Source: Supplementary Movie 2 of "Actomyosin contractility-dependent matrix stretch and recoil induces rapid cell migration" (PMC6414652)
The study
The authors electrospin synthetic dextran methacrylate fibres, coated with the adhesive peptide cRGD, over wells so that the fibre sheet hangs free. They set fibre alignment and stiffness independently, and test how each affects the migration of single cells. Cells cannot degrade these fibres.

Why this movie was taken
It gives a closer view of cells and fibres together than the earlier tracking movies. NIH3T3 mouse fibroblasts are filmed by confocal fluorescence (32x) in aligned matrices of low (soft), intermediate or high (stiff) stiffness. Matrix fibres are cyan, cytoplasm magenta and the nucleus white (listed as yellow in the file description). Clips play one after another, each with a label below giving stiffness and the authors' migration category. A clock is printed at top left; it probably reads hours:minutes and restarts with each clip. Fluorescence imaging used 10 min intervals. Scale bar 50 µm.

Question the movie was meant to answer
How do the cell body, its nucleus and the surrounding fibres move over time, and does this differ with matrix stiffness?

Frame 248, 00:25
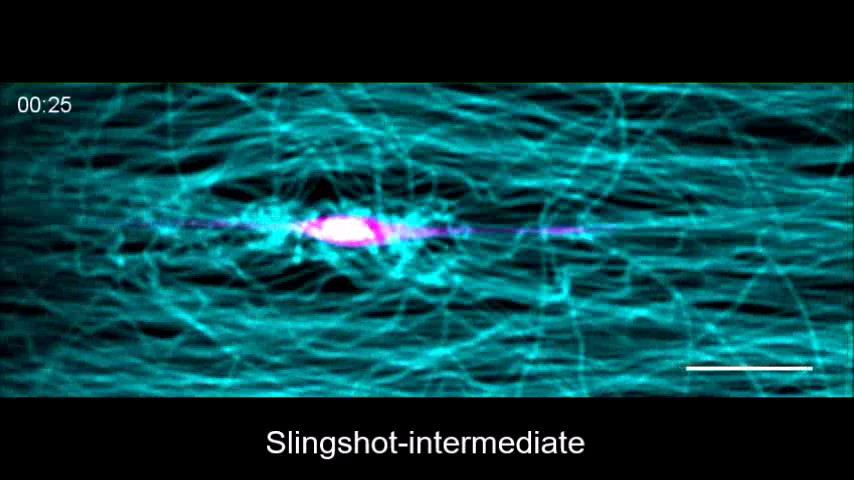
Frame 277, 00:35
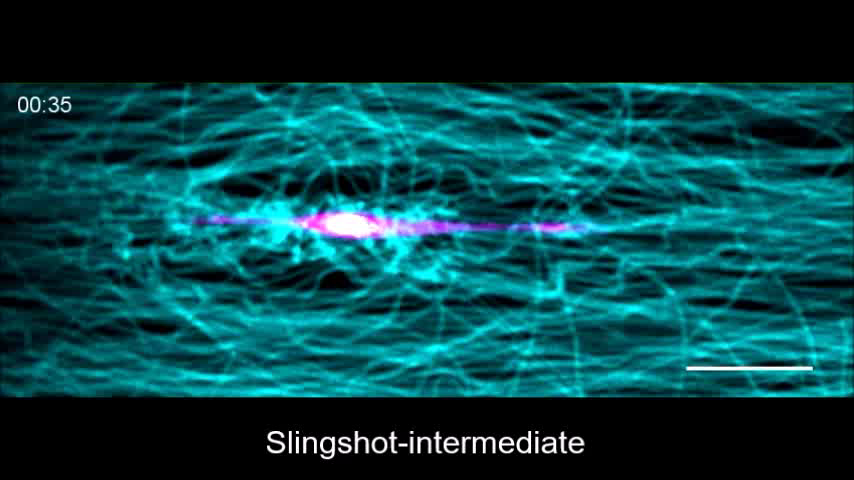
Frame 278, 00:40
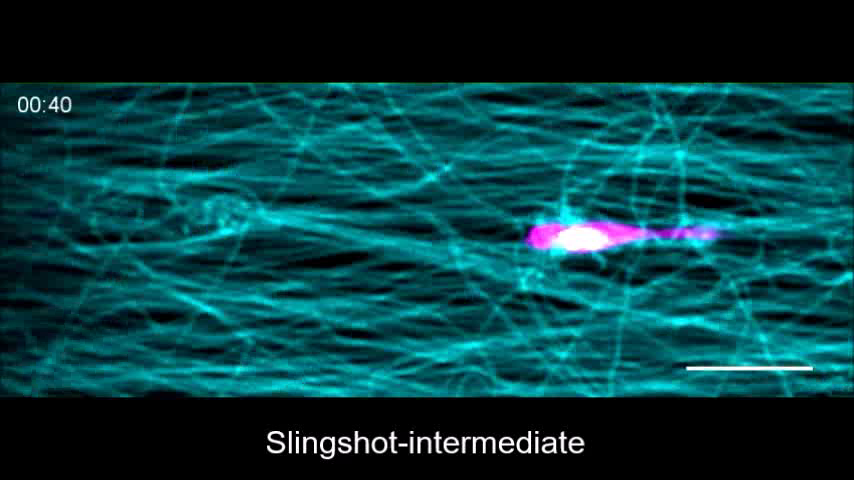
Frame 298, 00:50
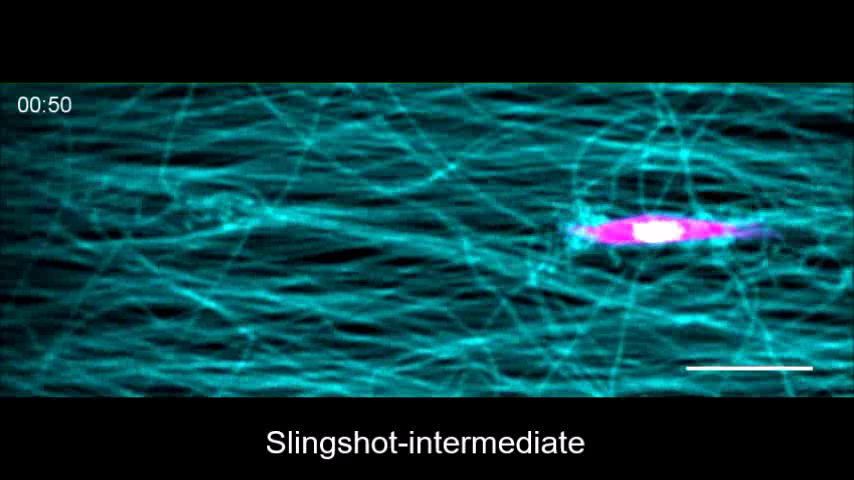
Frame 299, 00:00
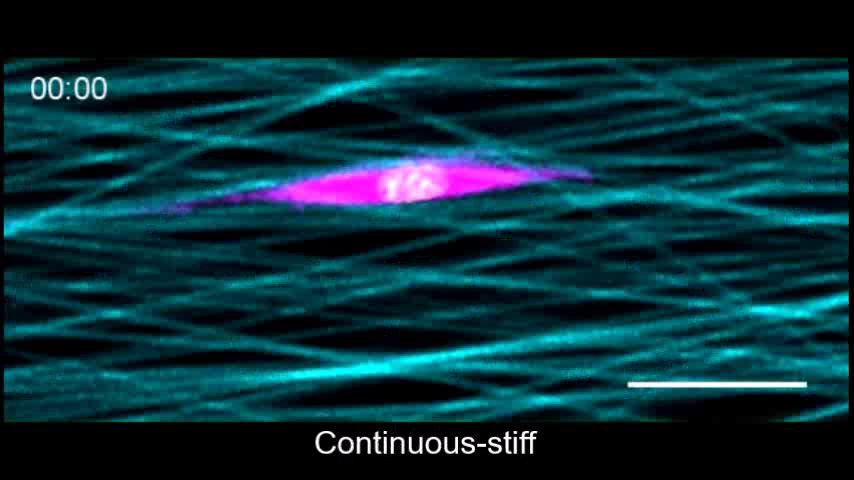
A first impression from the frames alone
A curled knot persists after release although most of the tangle springs open. Seen: a curled knot remains behind the cell at 00:40 and barely changes to 00:50, with straight strands fanning from it, while the tangles beside the body vanish within one step. The soft cell's knot, by contrast, unravels within one step. Inference: part of the matrix is recruited elastically and part is locked by entanglement or fibre-fibre bonding, even though these fibres cannot be degraded. Such a knot could be a lasting mark that biases later cells.

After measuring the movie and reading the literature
A fibre knot outlasts the slingshot
In three of four fibroblast release events that could be checked, most of the fibre sheet straightened within one imaging step but a clump of gathered fibre stayed behind, for 5 to 10 minutes in two and about 110 minutes in one; the authors mention such incomplete return in their replies to reviewers.

The tests that would settle the cause cannot be run on these files: removing the cell, imaging the site before it arrived, changing fibre chemistry, or following later cells. What follows is about residue, not about its mechanism.

A fibroblast in an aligned, intermediate-stiffness fibre sheet gathers fibres at both ends, loses its rear grip and shoots forward. The first reader noticed a curled knot left behind. It is real, though it is one knot over three distinct time points, 10 min by the clock. Its fibres are disordered (coherence 0.52-0.61; controls 0.78-0.91), and its pattern holds over time (0.91-0.94; controls 0.92-0.98), with a slight opening. It has no visible cytoplasm. Most tangle near the former body straightened in one step, but a second small curl stayed. One soft knot vanished in a step while another soft patch persisted, so that contrast is weak.

Residue followed release in 3 of 4 testable events, all in intermediate matrix. Movie 5 leaves two clumts, still there 5 min later, although one matches itself less well than controls do and coherence does not separate them from one control window. Movie 1 has a plug that jumps away as its cell leaves; a compact clump stays about 110 min. Yet that plug first lost much of its brightness and area, and the clump drifted on, so slow relaxation is not excluded. Movie 4 shows no clear knot; Movie 6 has no tangle to judge.

The simplest account is incomplete recoil of cell-gathered fibre. That the Movie 2 knot itself was made by the cell is inferred: the clip begins with a tangle already present and matching across release is weak. Entanglement is a plausible lock; leftover-methacrylate bonding has little support, since crosslinking precedes seeding; secreted fibronectin is possible.

The finding is ordinary in kind. Fig. 3b shows the same knot, and the peer review file says condensed matrix relaxes quickly with an incomplete return, citing this movie. Against lasting deformation, Fig. 4d shows one tracked fibre returning to its starting length. The nearest paper opened, PMC6327038, reports permanent reorganisation of this polymer's fibres after cell lysis; collagen does likewise. Supplementary figure images were not viewed, only their legends. What remains new is at most a lifetime for residue after one cell's release. Observation confirmed, interpretation partly supported, low interest.

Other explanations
1) Deposition defect present before the cell: not excluded for the Movie 2 knot (clip opens already tangled), 0.15; against it, Movie 1's clump appears where the cell-side plug sprang to (one event, one-step gap, identity inferred). 2) Slow relaxation rather than a locked state: order rises 0.52 to 0.61 in 10 min, Movie 1's clump shrinks and drifts; partial slow relaxation 0.45. 3) Chemical bonding by leftover methacrylates: crosslinking is light-driven and precedes seeding, so no direct support, 0.1. 4) Secreted fibronectin holding fibres: offered by the same laboratory for endothelial cells on this material, untested here, 0.2. 5) Torn-off cell remnants: seen in Movies 5 and 6; no magenta in this knot, thin remnants possible, 0.15. 6) Artefact (repeated frames, focus, saturation): 0.03; focus was not measured. Rivals overlap.

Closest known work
Nearest opened: PMC6327038 (passages read): same polymer, non-aligned DexMA fibre matrices with endothelial networks; limited fibre recovery after cell lysis, called permanent; secreted fibronectin suggested; reorganised matrices were reseeded. Differs: multicellular, 24 h, lysis rather than self-release. PMC6414652 (source, passages read): incomplete return stated in the peer review file, without a number. PMC5635002 (passages read): collagen bundles between cell pairs persist after cytochalasin D, modelled by sliding and merging (entanglement or bonding); differs in material and geometry. PMC6472805 (abstract only): irreversible changes in collagen and fibrin within minutes. PMC10431708 (abstract only): membranous tracks left by fibroblasts, a different trace. Left as new: only a lifetime for residue after one single-cell release (10 min in one, about 110 min in another).

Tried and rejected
Blob and disorder scans as unbiased detectors: not specific, flagged features in stiff matrix too, and missed the knot in the top three. Correlating the knot across release: 0.48, cannot prove identity. Coherence in Movie 5: does not separate clumps from control A. Saturation and repeated frames: excluded as the cause. Movie 6: no tangle to test. Search for fibre welding in this material: nothing relevant.

